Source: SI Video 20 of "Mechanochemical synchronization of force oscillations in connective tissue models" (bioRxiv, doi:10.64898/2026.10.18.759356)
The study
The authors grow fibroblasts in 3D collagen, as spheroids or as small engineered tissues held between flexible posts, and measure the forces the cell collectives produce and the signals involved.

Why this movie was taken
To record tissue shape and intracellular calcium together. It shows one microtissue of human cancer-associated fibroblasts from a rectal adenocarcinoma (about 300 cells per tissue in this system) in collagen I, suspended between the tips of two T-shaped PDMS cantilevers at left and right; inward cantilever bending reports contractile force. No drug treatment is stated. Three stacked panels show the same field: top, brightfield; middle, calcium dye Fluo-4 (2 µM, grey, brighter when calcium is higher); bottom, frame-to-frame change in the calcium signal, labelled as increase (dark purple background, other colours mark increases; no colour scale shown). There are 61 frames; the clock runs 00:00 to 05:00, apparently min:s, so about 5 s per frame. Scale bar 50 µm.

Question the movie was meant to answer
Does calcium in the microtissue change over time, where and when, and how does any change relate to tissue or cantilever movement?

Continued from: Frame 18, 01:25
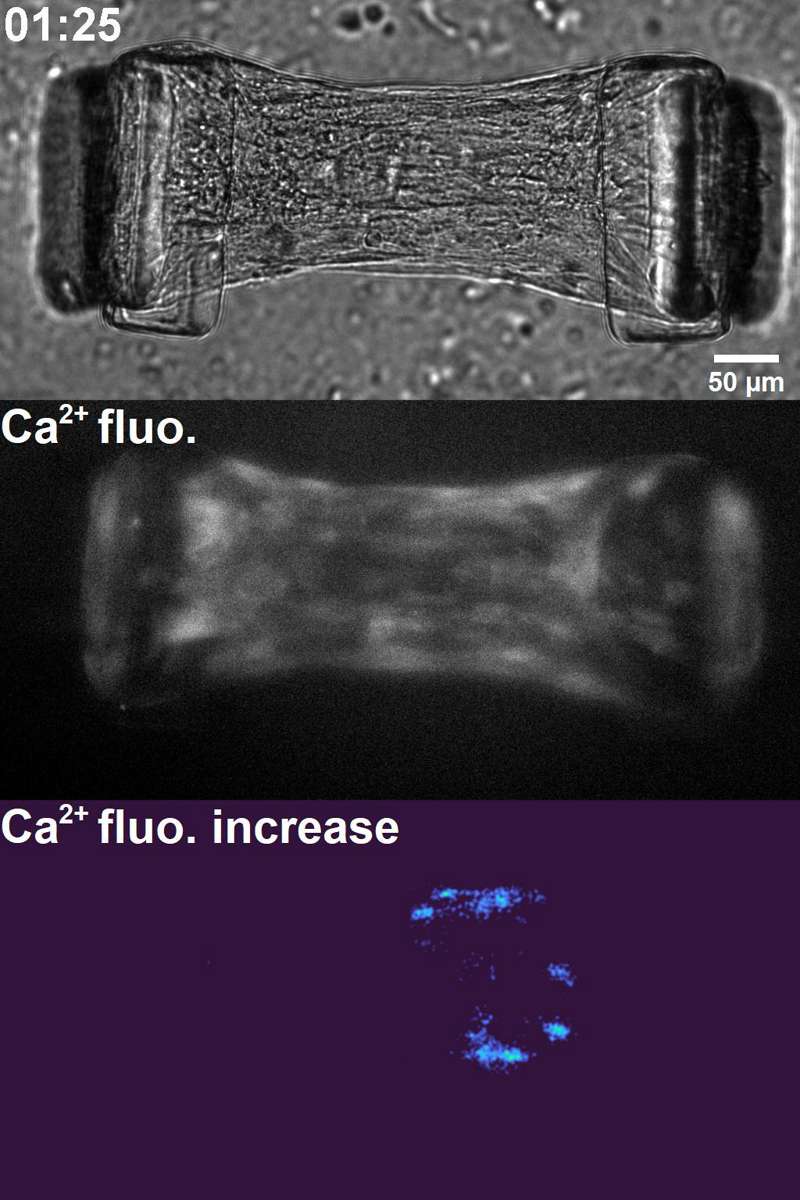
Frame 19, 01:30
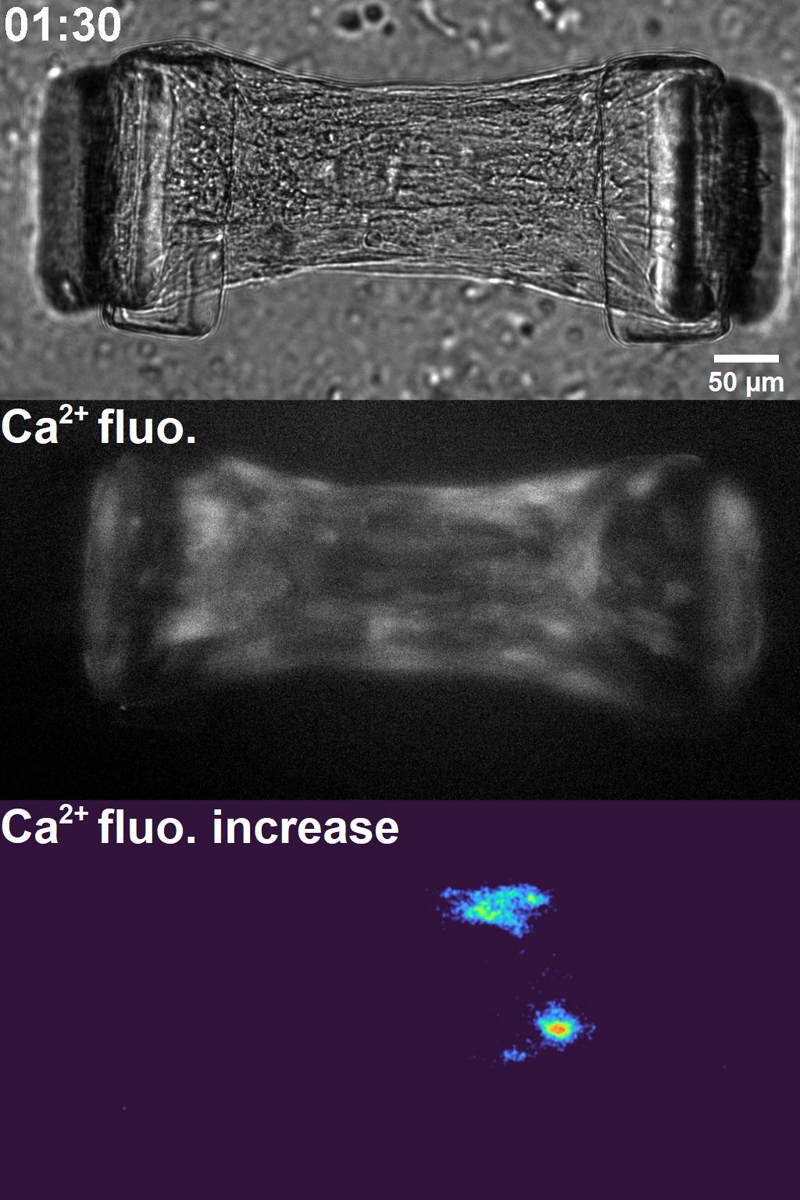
Two calcium sites now win out in the half nearer the far post, while the weaker ones around them die away. Just inside the opposite edge, a focus that was modest at 01:25 becomes the strongest signal without moving, and Fluo-4 brightens there. Amplification in place suits a cell crossing its firing threshold, when calcium-sensitised IP3 receptors open together.

Along the first free edge, scattered rises merge into one patch about 80 µm long that widens roughly 20 µm into the tissue, while its end nearer the first post goes quiet. Calcium is probably filling one long edge fibroblast or recruiting a cell beneath it. The opposite edge's rise has nearly gone, as has the mid-tissue one, so the second firing I proposed there was at most brief and weak. A diffusing trigger from these neighbours, about 40 µm away, could have reached the new focus, but chance timing is possible too.

The posts are now about 1.9 µm closer than at the start. Tissue beside the far post, slightly stretched during the first minute, is beginning to shorten as calcium arrives. Stretch could have primed these cells through mechanosensitive channels, although the strain was only about 0.2%.

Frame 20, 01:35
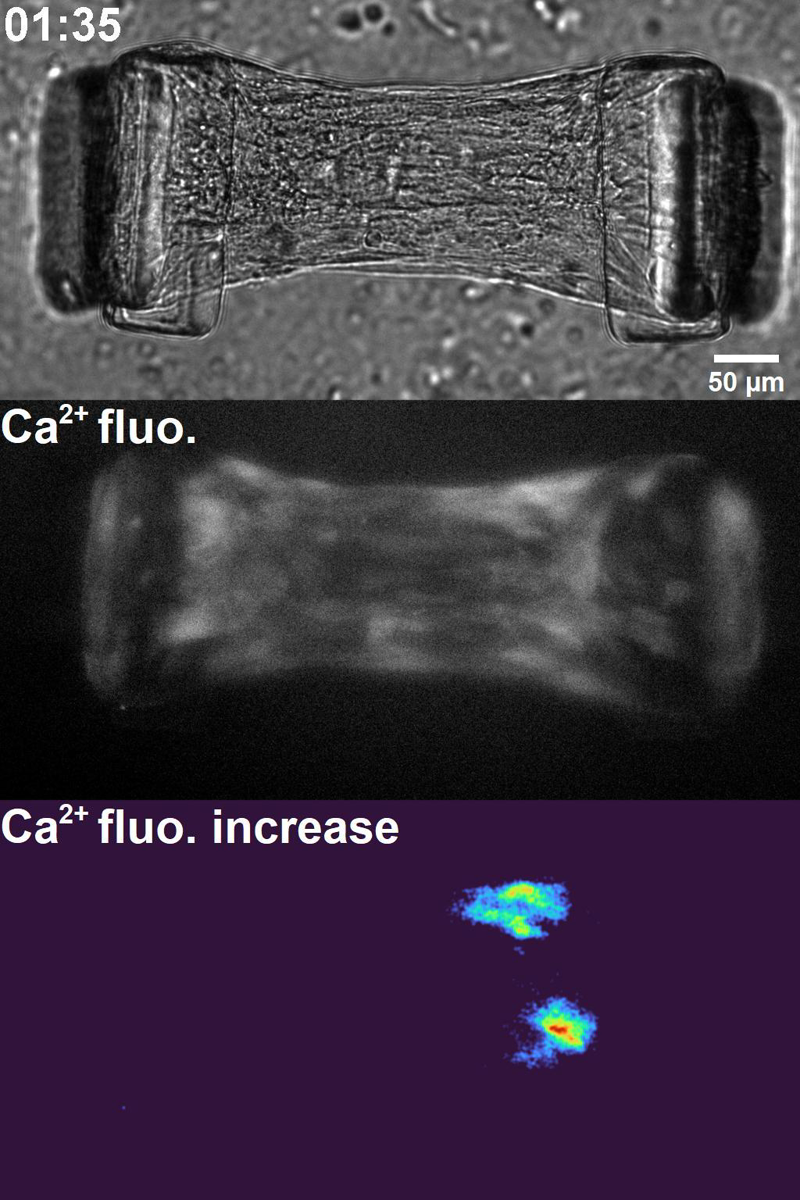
Both active sites keep calcium raised and involve more cytoplasm, in contrast to the cell at 01:05 that began clearing within about 5 s. Inside the opposite edge, the strongest signal stays in place while the responding area widens to about 55 µm and its core stretches obliquely toward the far post and edge. Calcium is probably spreading from a fixed initiation site as nearby IP3 receptors open, perhaps into an adjoining cell; continued channel entry would also prolong it.

Along the first free edge, calcium strengthens both at the edge and deeper in, and the active zone extends about 15 µm farther toward the far post. These two maxima favour an edge fibroblast and a cell beneath it over one cell filling. The far end was already rising at 01:30, so local travel is uncertain.

The tissue between the two sites stays almost quiet, giving no evidence of a link across it.

The posts have approached by about 2.0 µm, while tissue near mid-span, drawn slightly toward the first post until now, begins to move back toward the far post. Fresh pull from the newly active region is the simplest explanation.

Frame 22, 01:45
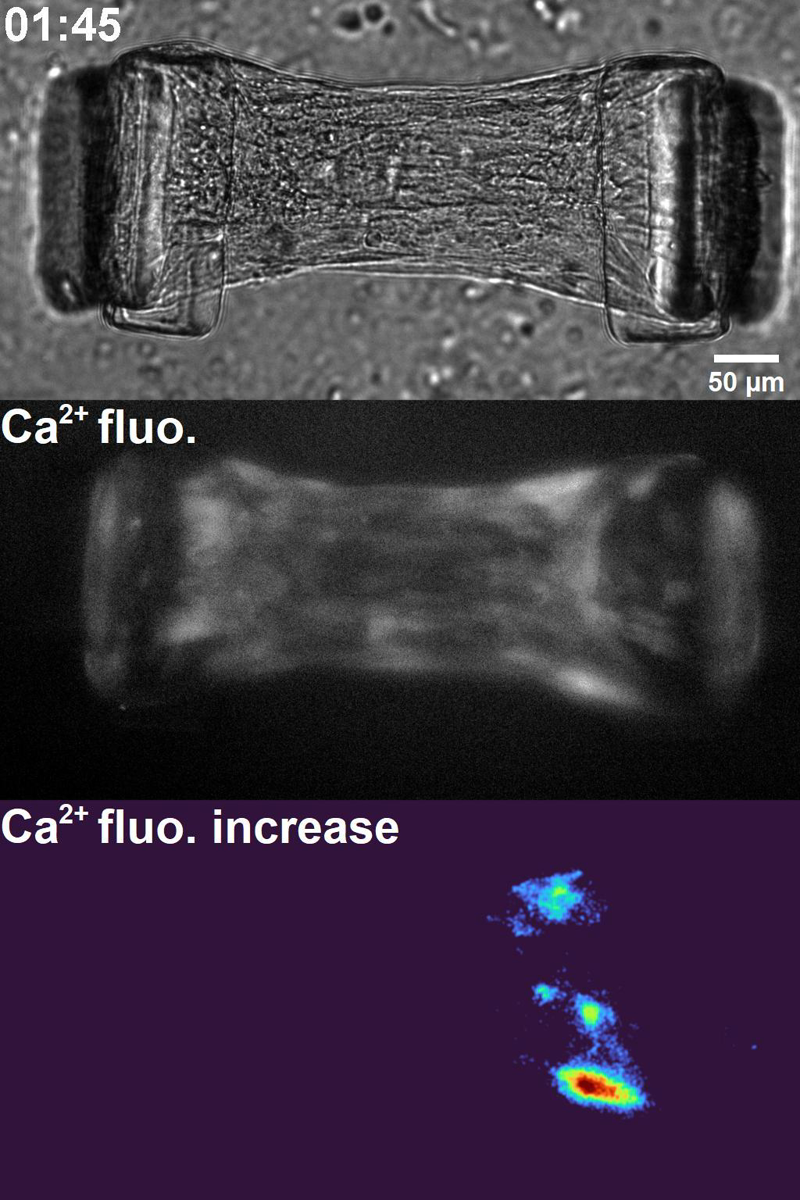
A fibroblast along the opposite free edge now fires strongly near the far post. Its stretch of edge is silent on the map at 01:40, but by 01:45 an oblique patch about 75 µm long gives the strongest signal, and Fluo-4 brightens clearly. This all-or-none onset within about 5 s again suits regenerative IP3-receptor release, perhaps aided by channel entry.

The inner focus had shifted about 25 µm toward the far post at 01:40, then shrank to two small spots. A faint rise now bridges one of them and the edge cell. Their sequence and proximity make neighbour signalling, through gap junctions or ATP, plausible, but bridge and edge cell appear together, so no local front is resolved. At the first edge, the peak shifts about 25 µm toward the far post between 01:40 and 01:45 while its trailing end falls quiet.

Taken together, the centre of calcium activity has moved from beside the first post at 00:15 to beside the far post, about 280 µm in 90 s, or 3 µm/s. Cells recruited in turn across the strap fit this better than unrelated firing.

The posts are about 2.4 µm closer than at the start. Their approach is slowing as calcium over the whole tissue reaches its highest level so far, so shortening outlasts and lags the signal.

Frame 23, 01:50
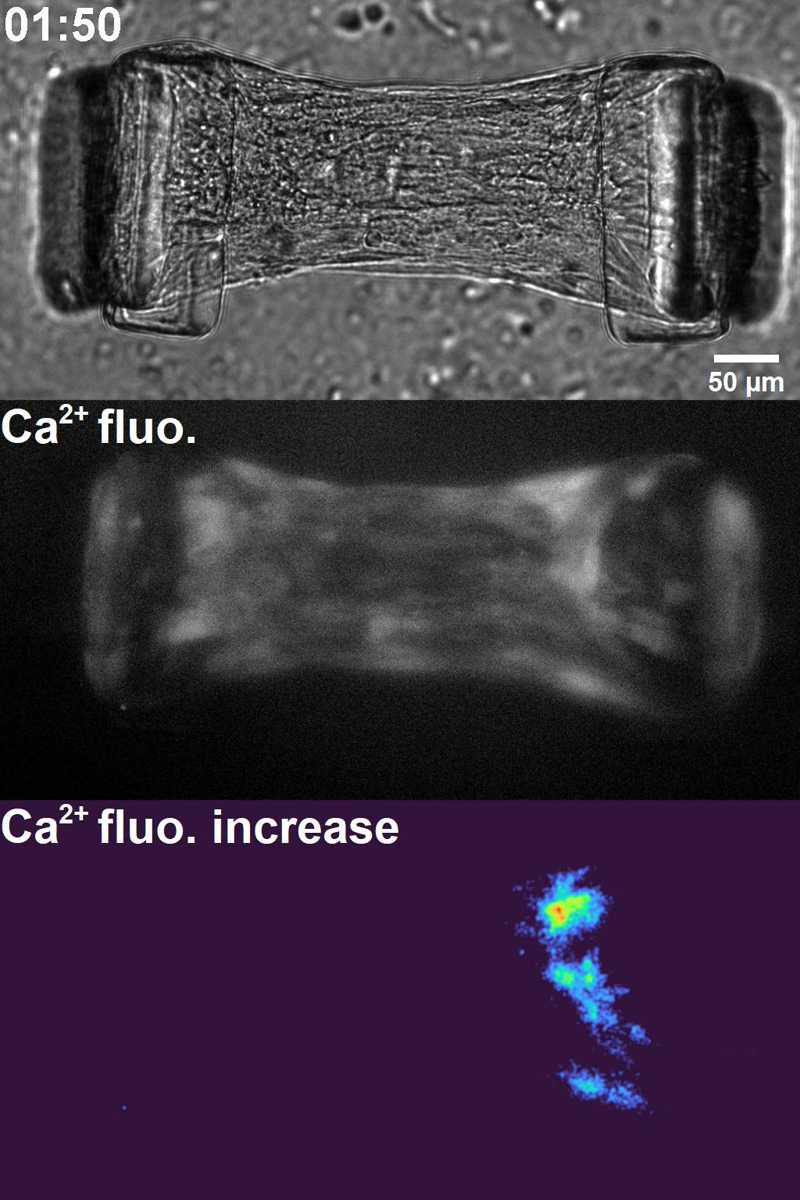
Calcium activity now links up across the tissue, next to the far post, as the edge cell that fired at 01:45 begins to clear. That cell's Fluo-4 loses about half its rise within 5 s, so this was a brief pulse like the one at 01:05; the weak signal left on the map is calcium not yet cleared.

Meanwhile, the inner spots give way to an oblique band of raised calcium whose strongest part lies about 30 µm closer to the first free edge, and the site beneath that edge strengthens, peaking about 15 µm deeper. Fluo-4 brightens between them, in tissue that was quiet at 01:35. Cells there are probably recruited from both sides by gap junctions or ATP, although shared strain near the post could also trigger them through stretch-activated channels. The band lies across the strap, as a front travelling from post to post would.

The posts are about 2.5 µm closer than at the start, and tissue beside the far post is now shortening quickly, a few frames after its calcium rose. The tissue next to the first post has almost stopped shortening. Contraction, like calcium, therefore moves along the strap, with the mechanical response behind.

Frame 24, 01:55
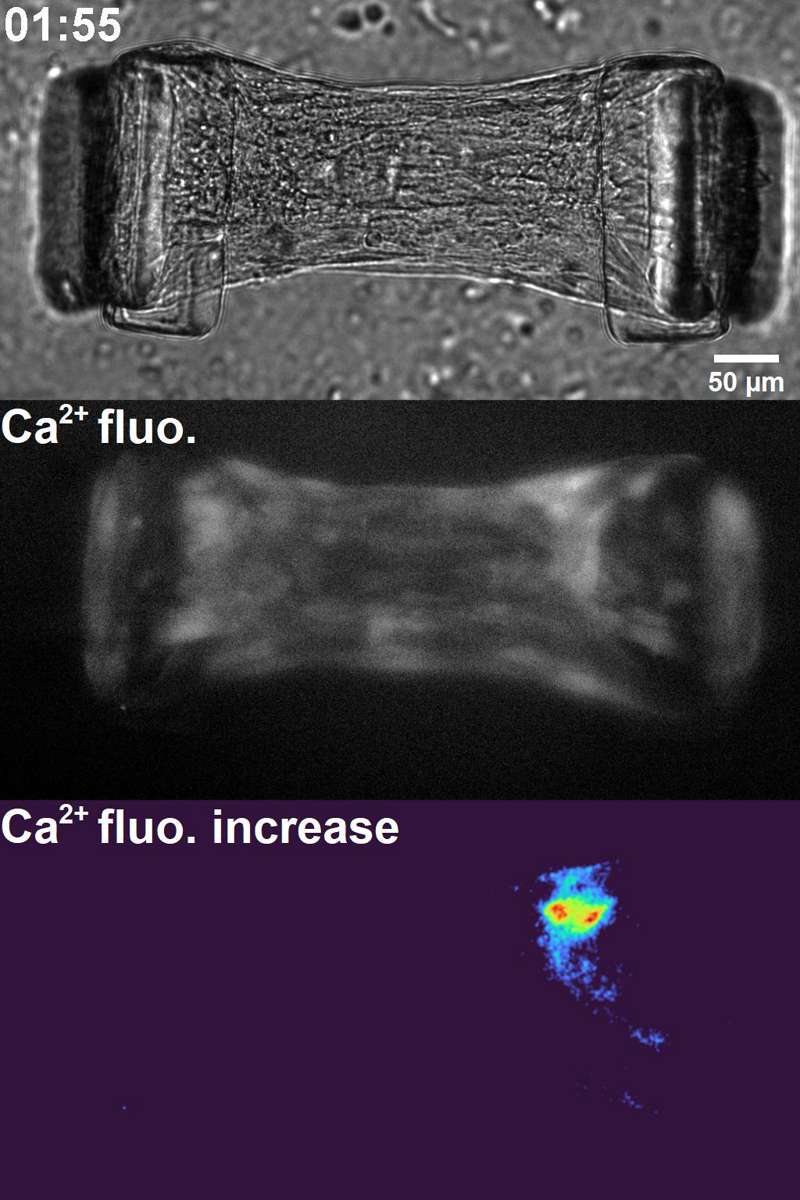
Raised calcium now concentrates beneath the first free edge near the far post, while the rest of the cross-tissue activity dies away. The main site holds its position and a second, equally strong maximum develops about 25 µm nearer the post, where calcium was already rising more weakly at 01:50. Amplification there suits a second release zone reaching threshold, either in an adjoining fibroblast or in the same long cell; Fluo-4 stays bright around both.

A weak rise now fills the gap between this site and the inner band, but the band itself fades to fragments. The link across the tissue was therefore brief. The opposite-edge cell keeps clearing calcium, its Fluo-4 dimmer again.

Activity at the first edge has lasted about 30 s, probably through successive recruitment of cells, or through sustained channel entry.

The posts are about 2.7 µm closer than at the start, and the region just inside the far post is shortening at its fastest, while the region beside the first post has stopped and begins to lengthen slightly. In other fibroblast microtissues, cells made to contract locally compress their own region and stretch the passive remainder (PMC9911700); the same tug may act here.

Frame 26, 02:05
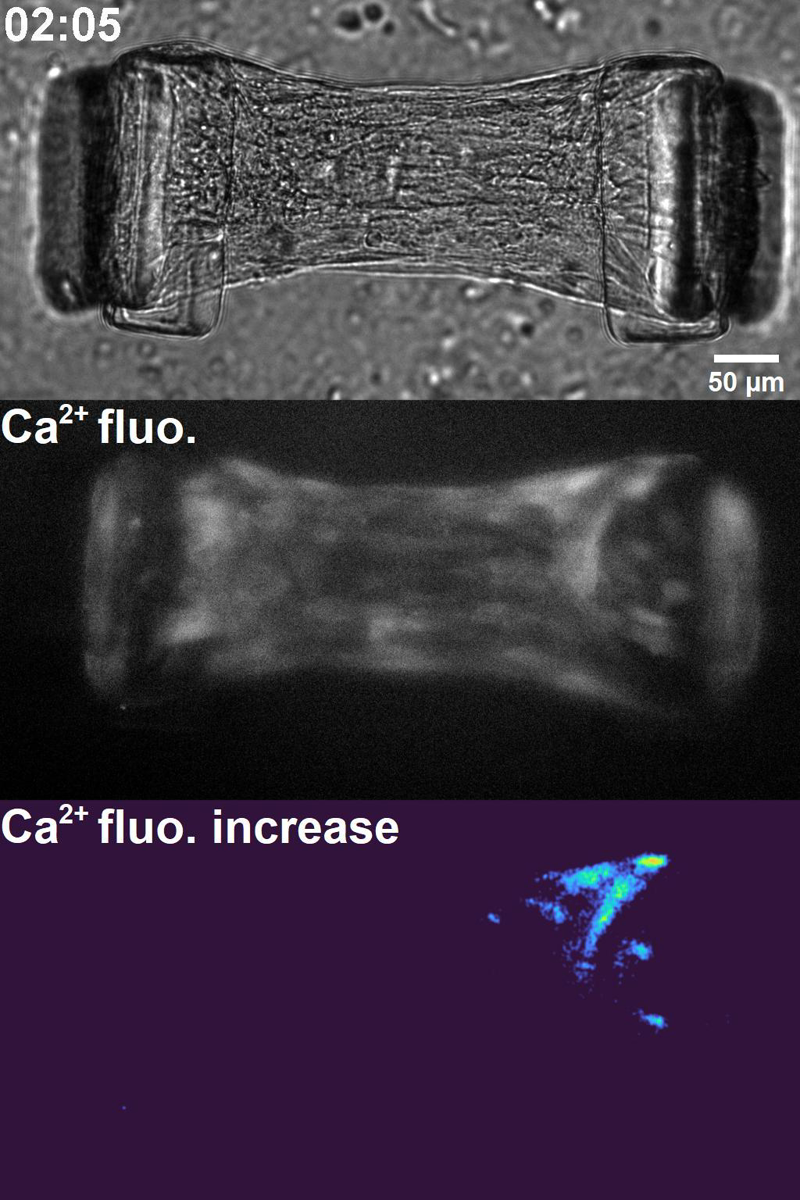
Calcium activity leaves the cluster beneath the first free edge and moves into the tissue's anchorage at the far post, as the cluster goes from release to clearance. Its twin maxima weaken in place at 02:00 while the rise along the edge strengthens. By 02:05 they have broken up, and Fluo-4 dims on their mid-tissue side but stays bright in an arc curving around the post's inner side.

The strongest signal at the edge moves about 50 µm toward the post between 02:00 and 02:05, into the corner where the map was silent. That is roughly 10 µm/s, faster than the tissue-wide advance of about 3 µm/s. A regenerative IP3-receptor wave inside a cell, followed by a wait before the next cell fires, would give both speeds, though delayed firing of a second cell fits too. A thin oblique strand about 55 µm long also rises along the arc, probably a fibroblast stretched around the anchorage. Deeper foci remain small and separate, so recruitment is selective.

These cells are well placed to pull on the post. The posts are about 2.9 µm closer than at the start, still moving inward but more slowly.

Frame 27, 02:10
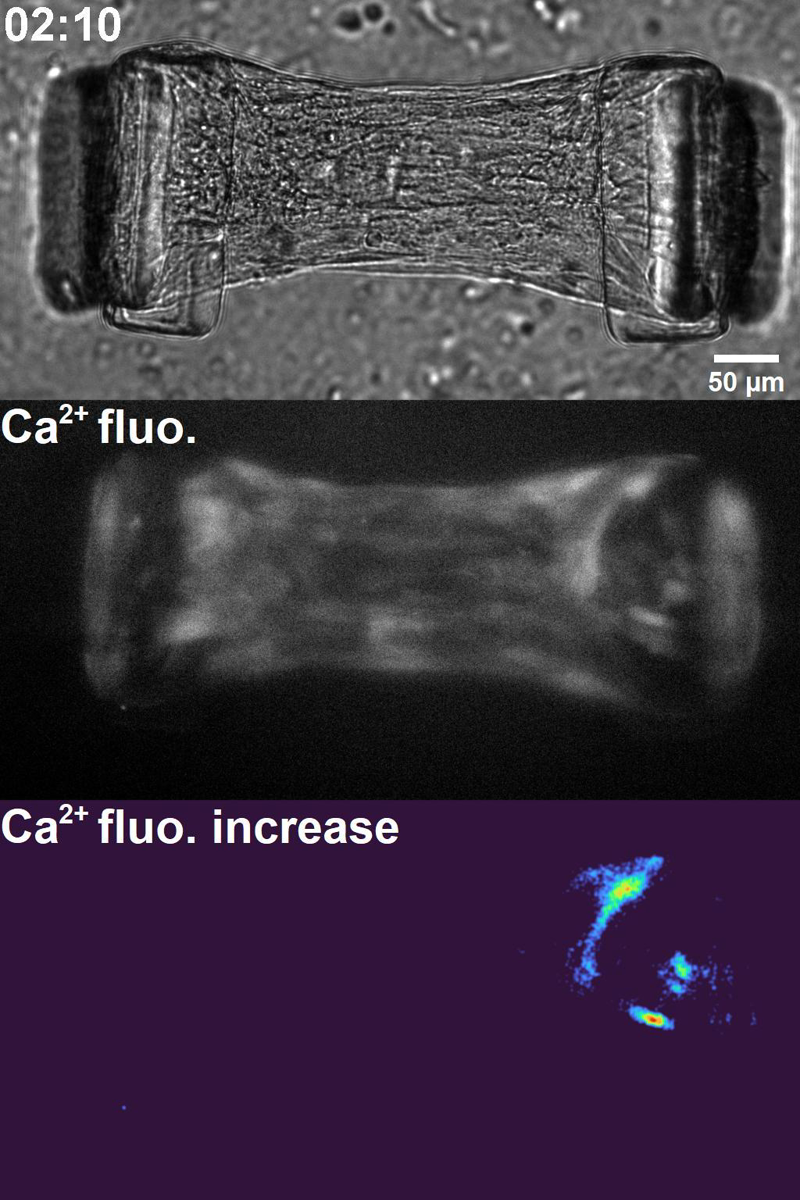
Calcium firing now moves deeper into the anchorage at the far post, where a compact cell in the half nearer the opposite edge goes from a weak rise at 02:05 to the strongest signal in the tissue. Its elongated Fluo-4 patch, about 35 µm long, brightens without moving, again suggesting a cell crossing its threshold for IP3-receptor release. A smaller focus also strengthens closer to the post, while the one beside the arc disappears.

Along the arc, the strand I took for a fibroblast stretched around the anchorage keeps its calcium raised. Its peak grows near the first free edge and its weak tail fills in about 25 µm farther around the post, so calcium is probably spreading through that cell or into a neighbour. The corner rise fades, so the spread there was brief.

Quiet tissue separates the arc from the compact cell, so direct spread is not shown, though ATP or shared strain could link them.

The posts have almost stopped moving, about 3 µm closer than at the start or roughly 1% of the tissue's free span. Pull is therefore near its maximum as the calcium activity reaches the end of the strap.

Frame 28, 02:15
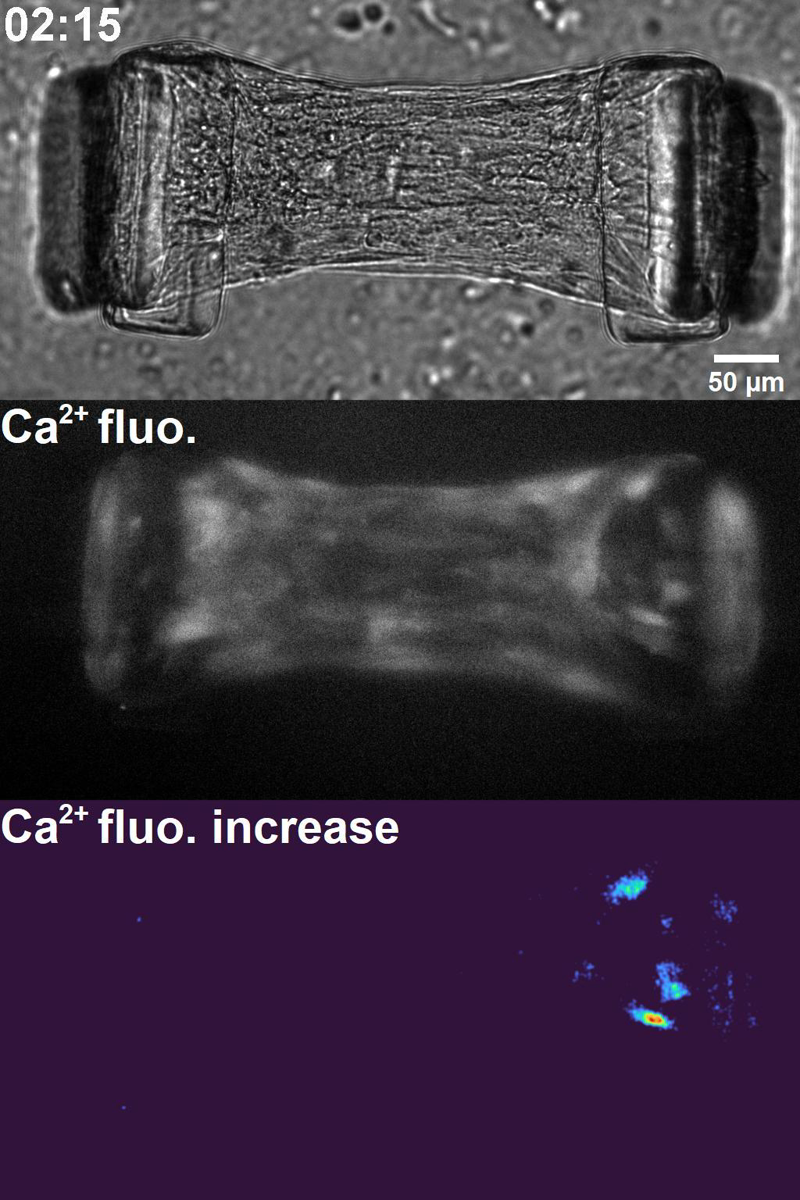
Raised calcium along the arc is ending, so activity is now confined to a few cells within the anchorage at the far post. The strand's signal shrinks to a patch about 35 µm long near the first free edge, leaving only specks at its tail, and Fluo-4 dims along the arc. The spread I proposed at 02:10 therefore went no farther; pumps are probably clearing calcium there.

The compact cell keeps the strongest signal without moving, and its Fluo-4 is unchanged from 02:10. Release or entry is therefore just balancing removal at its peak, a longer hold than in the cells that began clearing within 5 s.

Next to it, the neighbouring focus changes balance: its part nearer the compact cell strengthens while its former peak fades, a shift of about 15 µm. Because it moves toward a cell that had already fired, a simple outward relay is unlikely here; ATP or independent local release fits better. Faint rises behind the post are too weak to assign to cells.

The posts are level at about 3 µm closer than at the start. The pull is held, not growing, with calcium still high only near the far post, so most of the tissue is sustaining tension after its own calcium pulse.

